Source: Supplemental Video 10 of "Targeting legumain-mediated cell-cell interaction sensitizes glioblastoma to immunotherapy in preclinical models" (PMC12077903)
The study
The authors ask what legumain does in macrophages and in glioblastoma cells, using patient single-cell data, cultured cells, inhibitors, gene knockdown and mouse tumours.

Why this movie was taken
It belongs to a pair (Videos 9 and 10) of human THP1 macrophages, differentiated with phorbol ester, used to measure movement speed with or without the legumain inhibitor C11 (1 µmol/L). By order this is probably the C11-treated well, with Video 9 the control, but no label confirms it. Cells in a 96-well plate were imaged in an Incucyte every 15 min for 24 h, which fits the 97 frames. It is a single panel: a grey, label-free image with coloured circles and lines drawn by the tracking software TrackMate. The colours are software overlay, not fluorescence; they run from blue at left to red at right, and their code is not explained. No clock or scale bar is visible.

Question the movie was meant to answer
How do THP1 macrophages move over the recording, and does blocking legumain change their speed?

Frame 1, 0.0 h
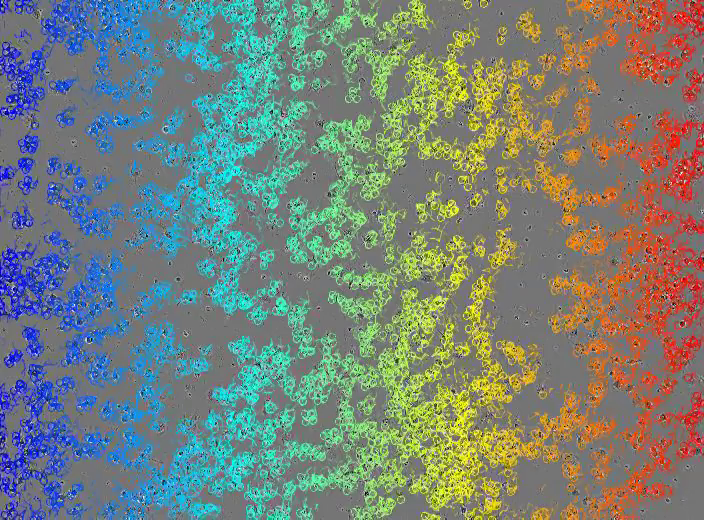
These are human THP1 monocytes that phorbol ester has pushed toward a macrophage state. The ester mimics diacylglycerol and activates protein kinase C, so the cells largely stop dividing, raise integrins such as CD11b and attach to the plastic (PMC7347797). Macrophages of this kind crawl by polymerising actin into protrusions at the front, gripping through integrins, and contracting and releasing the rear. With no attractant gradient described, movement should be mostly undirected.

Legumain is a lysosomal protease that cuts after asparagine, matures some cathepsins and can also be secreted. It increases the migration of human monocytes in other work (PMC6539540), so blocking it with C11 could plausibly slow these cells through adhesion turnover, matrix cleavage or signalling. This well is probably the treated one, but only comparison with its partner could show an effect.

At the start, the macrophages sit in dense clusters and branching chains separated by bare plastic. Leukocytes can bind one another through β2 integrins and ICAMs (PMC10886500), and phorbol ester induces ICAM1 in THP1 cells (PMC7347797), so they may have clumped; uneven settling could give the same pattern. Even isolated objects often carry a rosette of several overlapping tracking circles, either a small clump or one spread cell detected several times, so circle number is not cell number. Short lines already surround many cells, so the software draws at least part of each path ahead of time; no movement can yet be seen.

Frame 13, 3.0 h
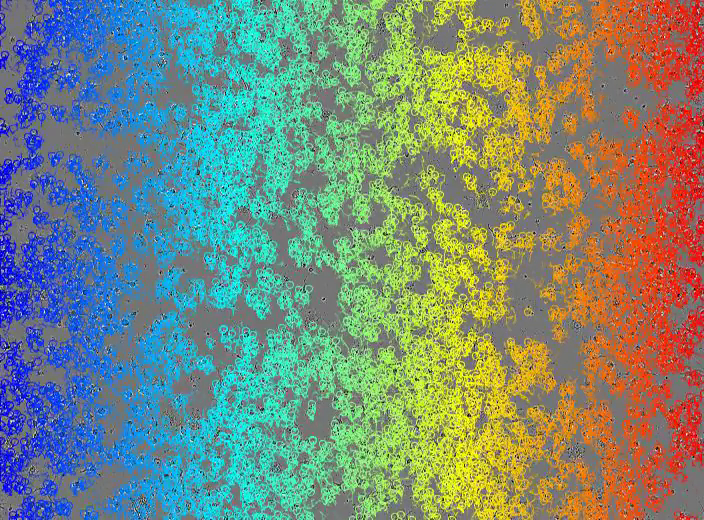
The macrophages are probably spreading and loosening from their clumps into the nearby bare plastic. Over three hours the chains broaden and join, and open ground falls from about 42% to 19% of the field. Gaps narrow from their edges while the largest stay in place, so cells are rearranging locally rather than migrating together in one direction. Integrin grip and actin-driven protrusion would produce this, and weaker cell–cell adhesion may help. The partner well also fills, from about 75% to 65% open, so this spreading is not peculiar to one treatment. It starts much sparser, however, so the two wells are not matched for crowding.

The number of tracked objects also seems to rise. Division is an unlikely source, because phorbol ester largely arrests these cells and a few hours is too short. Cells leaving piled clusters could become separately detectable, late settlers could attach, or the software could split one flattened, textured cell into several objects. Path lines also build up fastest in the first two hours and add to the apparent cover.

Between some frames the whole field, including cell-free specks on the plastic, jumps together by up to about two-thirds of a tracking circle's width. Unless corrected, this adds false speed to every cell. Gap closure cannot be read as faster crawling, and nothing here isolates an effect of C11.

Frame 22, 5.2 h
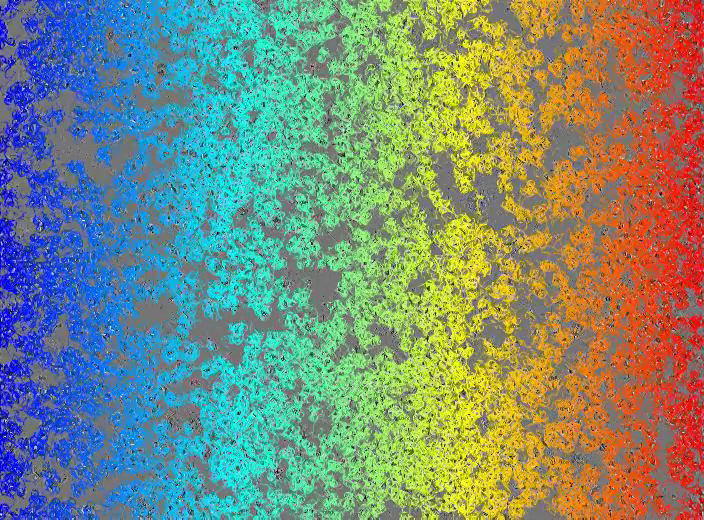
The macrophages probably keep dispersing outward from their clusters, each cell exploring a short range. The gap on the far right is now largely crossed by cells and tracks, smaller gaps break into islands, and open ground is down to about 12%. The large central gap persists, narrowed from its edges. Infilling is gradual and comes from several sides, which fits undirected crawling with actin protrusion and integrin adhesion, rather than a collective front or gradient. Crowding may also bias cells toward free plastic, where fewer contacts block protrusion.

The path lines are denser and more tangled. Their pattern stays fixed and fades over about four hours, and some were present at the first frame, so each path is probably drawn about two hours ahead and two hours behind. Some apparent coverage is therefore ground a cell has left or has yet to reach. The lines also record the shared jumps of the whole field, so their length overstates crawling. Individual cells cannot be followed reliably here, and crowded detections may swap identities. Movement looks sustained, but neither speed nor a C11 effect can be judged.

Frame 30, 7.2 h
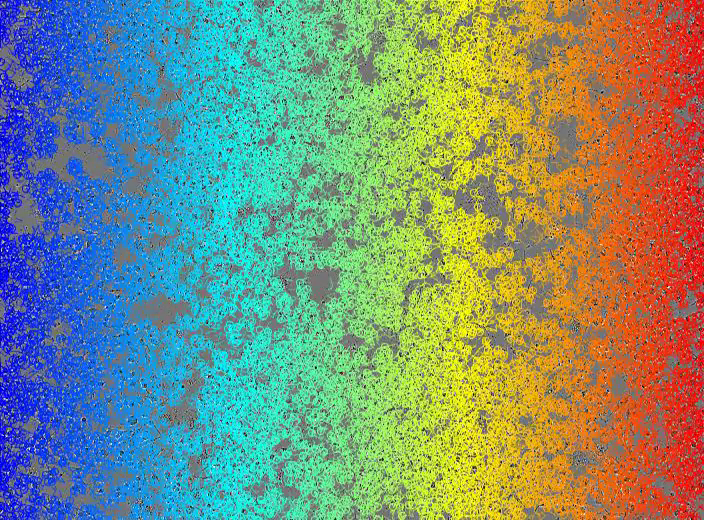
The macrophages probably continue to spread out locally, filling bare plastic without moving together in one direction. The channel left of the central gap, open at 5.2 h, is now broken up by detected cells, and the branching gap right of centre has split into smaller pockets. The central gap and several others stay in place, so filling is uneven. A small gap near the top centre is clearer now, suggesting that cells also vacate ground. Such two-way exchange fits individual crawling, with integrin grip and rear release, better than an advancing sheet. Transient clumping could also open space.

The pocket right of centre looks granular where the central gap is smooth, so it probably holds debris or undetected cells rather than clean plastic.

The tangled texture gives way abruptly, between 7.0 and 7.2 h, to crisp separate rings. Cells could not reorganise so widely in one step. Similar crisp frames come at 3.0 and 4.8 h, so this is probably a video-compression refresh that sharpens the rings, with the path lines still present beneath. Coverage mainly reports detections and their nearby paths, leaving speed and any C11 effect unresolved.

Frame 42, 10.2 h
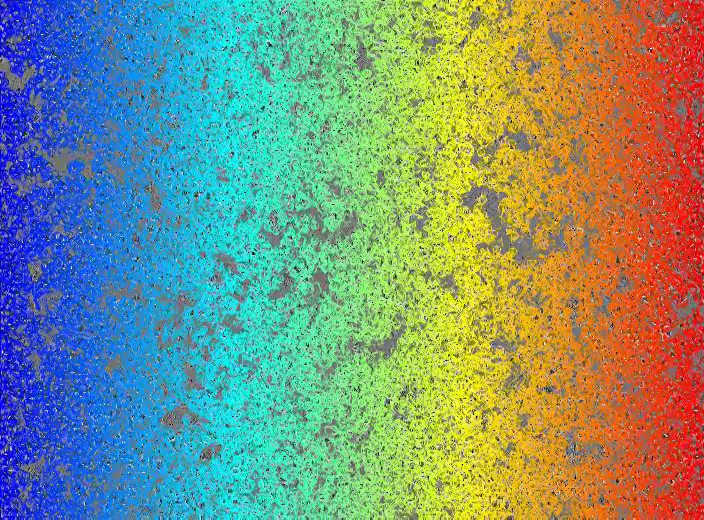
The macrophages probably keep crawling individually into nearby bare plastic, without any shared direction. The central gap, which had persisted since early on, shrinks gradually from about 8 h, splits near 9 h and is now a few small pockets. The open patch to its left is mostly filled too, and open ground falls to under 2% of the field. Cells entering from several edges fits actin-driven protrusion and integrin grip, perhaps biased toward space by crowding; flattening and spreading could contribute.

Filling is not one-way. Just above the old central gap, scattered openings widen by 10.2 h into a distinct new pocket. Right of centre, pockets join by about 8.2 h into a branching channel that is still open, so the splitting I described at 7.2 h was not lasting. Cells in both places may be withdrawing or regrouping, supporting two-way exchange.

The upper-left gap nearly vanishes at 9.8 h and returns by 10.2 h, too fast for cells; overlay smearing therefore exaggerates coverage, although that gap is smaller overall. Neither speed nor a C11 effect can be read from gap closure.

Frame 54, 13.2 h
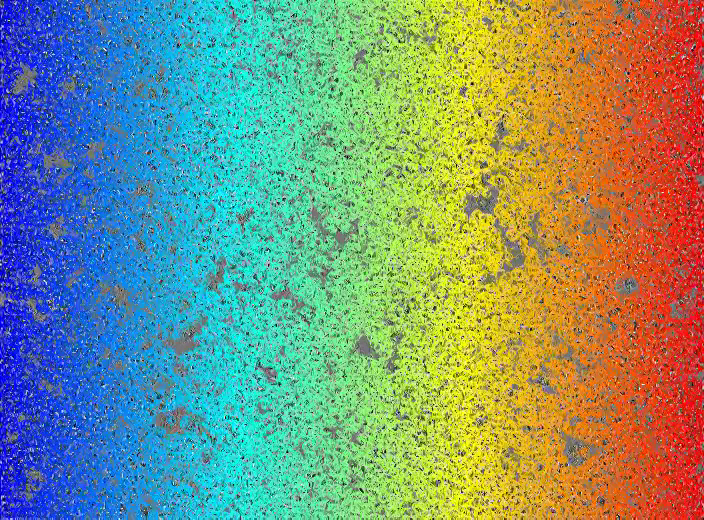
The macrophages probably keep crawling individually into the remaining free plastic, spreading more evenly without moving together. The branching channel right of centre, still open at 10.2 h, narrows and is bridged at its waist from about 11.8 h, leaving two main pockets joined at most by a thin strip. The gap below centre loses its long arm gradually and by 12.8 h is a compact pocket beside a thin remnant. The old central gap is down to faint fragments, while the newer pocket just above it stays open but shrinks. Cells enter from several sides while the pockets hold their places, as expected from actin protrusion and integrin grip without a shared heading; further flattening could add to this.

A small patch on the right is visible by about 11 h and becomes clear and rounded by 12.2 h, so coverage is still lost in places. It and the lower-right patch look granular rather than smooth, so they may hold clumped or undetected cells, and not every undetected patch is bare plastic. With less space left, slower infilling would not mean slower crawling, and any C11 effect remains unresolved.

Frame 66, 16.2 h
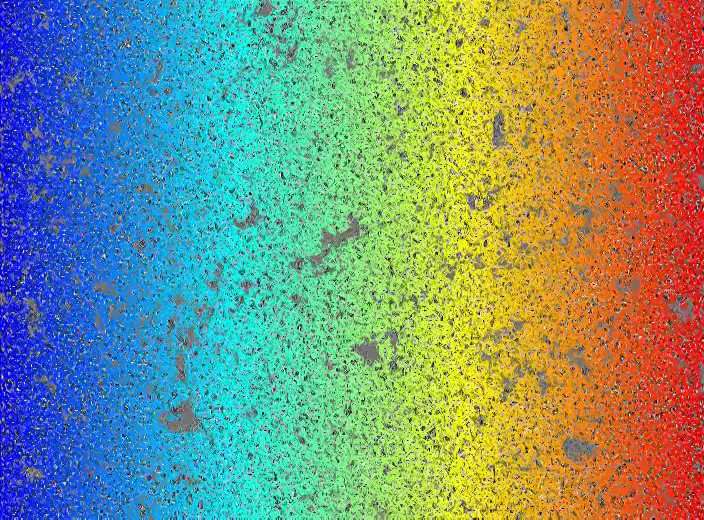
The macrophages now seem to trade ground rather than simply fill it: some pockets close while others open, as expected when individually crawling cells wander through an almost occupied layer. Right of centre, the upper pocket shrinks to two fragments by about 14.8 h. The lower one first rounds up, then is largely infilled between 15.2 and 16.2 h. Meanwhile the pocket just above the old central gap lengthens steadily from about 14.2 h and by 16.2 h joins a small neighbouring pocket into a diagonal cleft, and a patch opens near the top centre. The core of the old central gap stays filled, so this is ground lost next to it rather than the same gap reopening.

Cells probably leave these places by releasing their rear adhesions, or are drawn together through cell–cell contacts; lost detections could also contribute. The pocket below centre persists, perhaps because few cells reach it or the plastic there holds them poorly. This turnover suggests motility continues late in the recording, but it gives no speed and cannot isolate a C11 effect.

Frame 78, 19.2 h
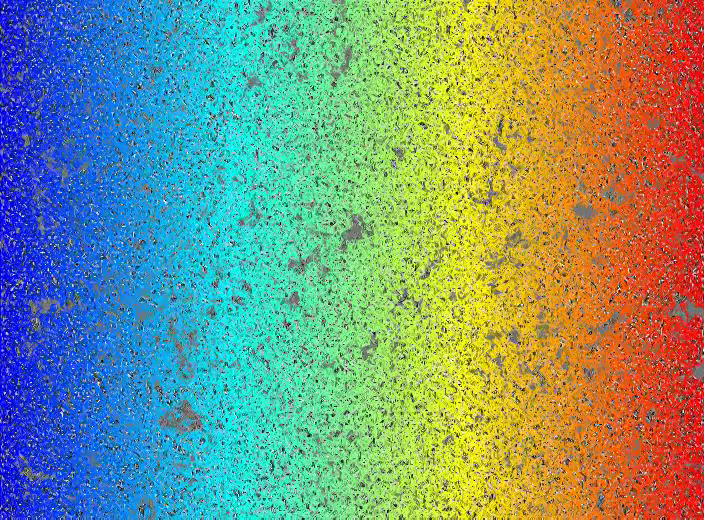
The macrophages probably keep exchanging ground as individual crawlers, with little net change in how full the layer is. The diagonal central cleft breaks up by about 17.8 h into a compact pocket and small fragments. The pocket below centre, which I suggested few cells could reach or hold, shrinks steadily to a thin remnant, so that plastic is not unusable. Meanwhile a compact patch opens on the right from about 17.8 h and the one at the right edge widens, as if cells there release their rear adhesions and leave or regroup.

The rounded lower-right patch disappears differently: objects are detected inside it by 17.8 h, leaving a ring-like rim that is gone by 18.8 h. Crawling in from the edge should fill the rim first, so a clump probably loosened or flattened and its cells became detectable, though cells settling from above could look similar. Ground exchange therefore mixes real movement with changing detectability, and gives neither speed nor a C11 effect.

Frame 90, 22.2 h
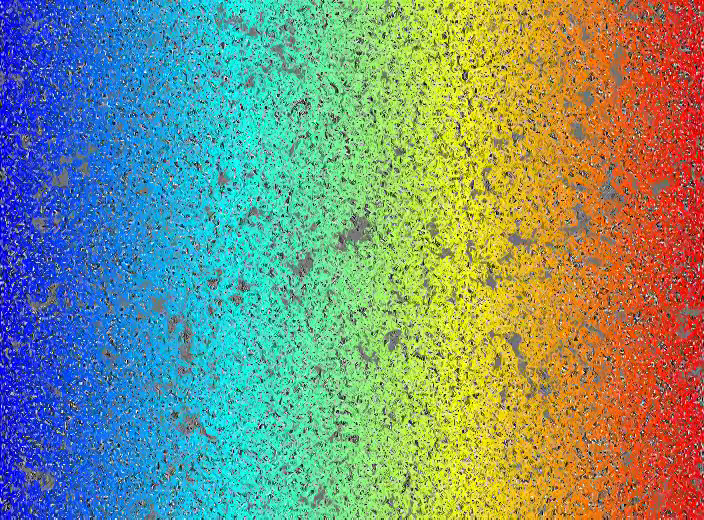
The macrophages probably go on swapping ground one by one, with more pockets now opening on the right than closing there. The compact patch on the right does not simply fill: from about 20.2 h it stretches and branches, as cells cover part of its old area while adjoining ground clears. Such lopsided turnover fits crawling cells that protrude into space on one side and release their rears on another. Above it, several small pockets appear by about 20.8 h and are clearer by 22.2 h, while the right-edge patch breaks into fragments and the lower-left pocket shrinks. The central pocket stays, changing mainly in outline.

One new patch among those on the right looks granular, so it may hold clumped or undetected cells rather than bare plastic. Cells regrouping through integrin–ICAM contacts could open gaps beside such clumps, but this is a guess. The opposing local changes argue against a shared heading, yet give no cell speed and no C11 effect.

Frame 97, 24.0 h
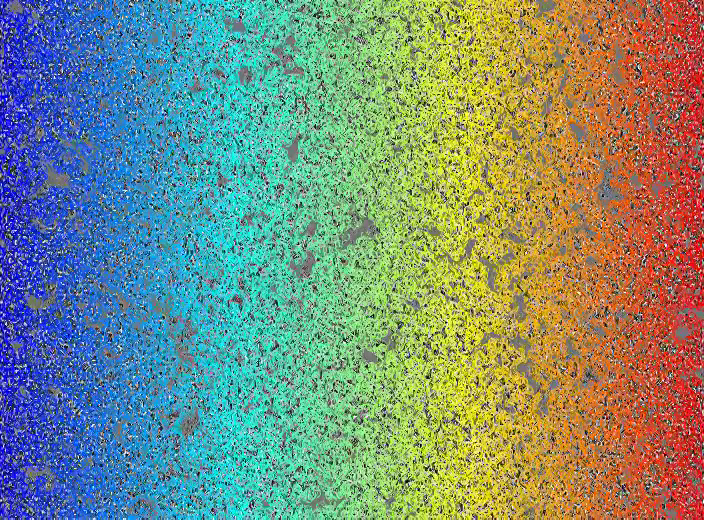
The macrophages right of centre are still exchanging ground, but the layer is probably not opening as much as it looks. Over the last two hours the path lines thin across the whole field, and they thin at a similar rate in the partner well and in the two wells of another inhibitor pair. If each path is drawn about two hours ahead, lines must run out as the recording ends. Gaps hidden beneath them are then uncovered everywhere, without any cell leaving.

Some local changes do not fit simple unmasking. In a branched gap right of centre the upper part shortens from about 22.5 h while a forked cleft clears below, and the two join by 23.5 h. Above them a narrow pocket, already present before 22.2 h, lengthens and bends, so that by 24.0 h these nearly line up as a broken chain of channels. Rear release by individual crawlers could start such gaps, and cell–cell adhesion could connect them, but detachment, lost detections or unmasking remain possible.

Elsewhere the central pocket persists. Gaps near the top centre look larger, which the thinning may explain. The rounded granular patch on the right persists and widens, which supports a clump of cells rather than bare plastic. Rearrangement continues to the end without a shared heading. Whether C11 changes speed needs validated, jitter-corrected tracks and a density-matched control.

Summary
THP1 macrophages crawl, in general, by extending actin protrusions, gripping through integrins and releasing the rear. Phorbol ester promotes this adherent state. Here they begin in clusters and chains, with about 42% of the field open (0 h). Detected cells fill gaps from several edges, leaving about 12% open at 5.2 h and under 1% by 13.2 h. This is probably individual dispersal plus flattening, with no shared heading visible. Ground is also lost: a new pocket opens just above the old central gap by 10.2 h, lengthens into a cleft from about 14 h and breaks up by 17.8 h, while a patch opens on the right. From 22 to 24 h more gaps show, but path lines thin then in all four macrophage wells examined, so much of this is probably unmasking.

The overlay limits this account. Each path seems to be drawn about two hours ahead and behind, so cover includes ground cells have left or not yet reached. Splitting of single cells may exaggerate filling, and some granular patches may hold undetected cells.

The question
The movie answers the question only partly. The macrophages appear to rearrange locally throughout, without a common direction: gaps fill from several sides between 0 and 13.2 h, then open and close in different places through 19.2 h and beyond. This is indirect evidence, because single cells cannot be followed reliably. The whole field also jumps between some early frames by up to about two-thirds of a tracking circle, which would add false speed to every track. Gap closure gives no speed, and slower filling late on could simply reflect less free space.

The effect of blocking legumain is not answered. The partner well (Video 9) fills too, but it starts about 75% open and is still about 14% open at 24 h. Crowding therefore differs from the start, and one well each, with treatment inferred from video order, cannot separate density from C11. That needs validated, jitter-corrected tracks, a scale, matched density and replicates. Continued rearrangement does suggest that, if C11 is present, it does not abolish motility.

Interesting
First, the early clusters give way to a near-continuous layer by 13.2 h, and the partner well shows the same trend more slowly from a sparser start. Cells may loosen integrin–ICAM contacts and spread. Confidence is moderate for the redistribution but low for the mechanism, since late attachment or repeated detection of one cell could contribute. Nuclear labelling with EdU would separate cell number from detection errors; blocking LFA-1 or ICAM-1 would test the contacts.

Second, ground is given up inside an almost full layer: the pocket above the old central gap opens, lengthens to 16.2 h and breaks up by 17.8 h, well before the late thinning of the path lines. Rear release, or cell–cell adhesion gathering cells, could do this. Confidence is moderate for the exchange and low for the cause, because detachment or lost detections could look similar. Membrane-labelled cells, viability dye and myosin inhibition would help.

Third, the granular lower-right patch gains detections inside it by 17.8 h, before its rim disappears at 18.8 h. A clump may have flattened in place rather than being invaded from outside. Confidence is low. Sparse nuclear labelling with z-stacks would distinguish flattening, settling from above and crawling in.

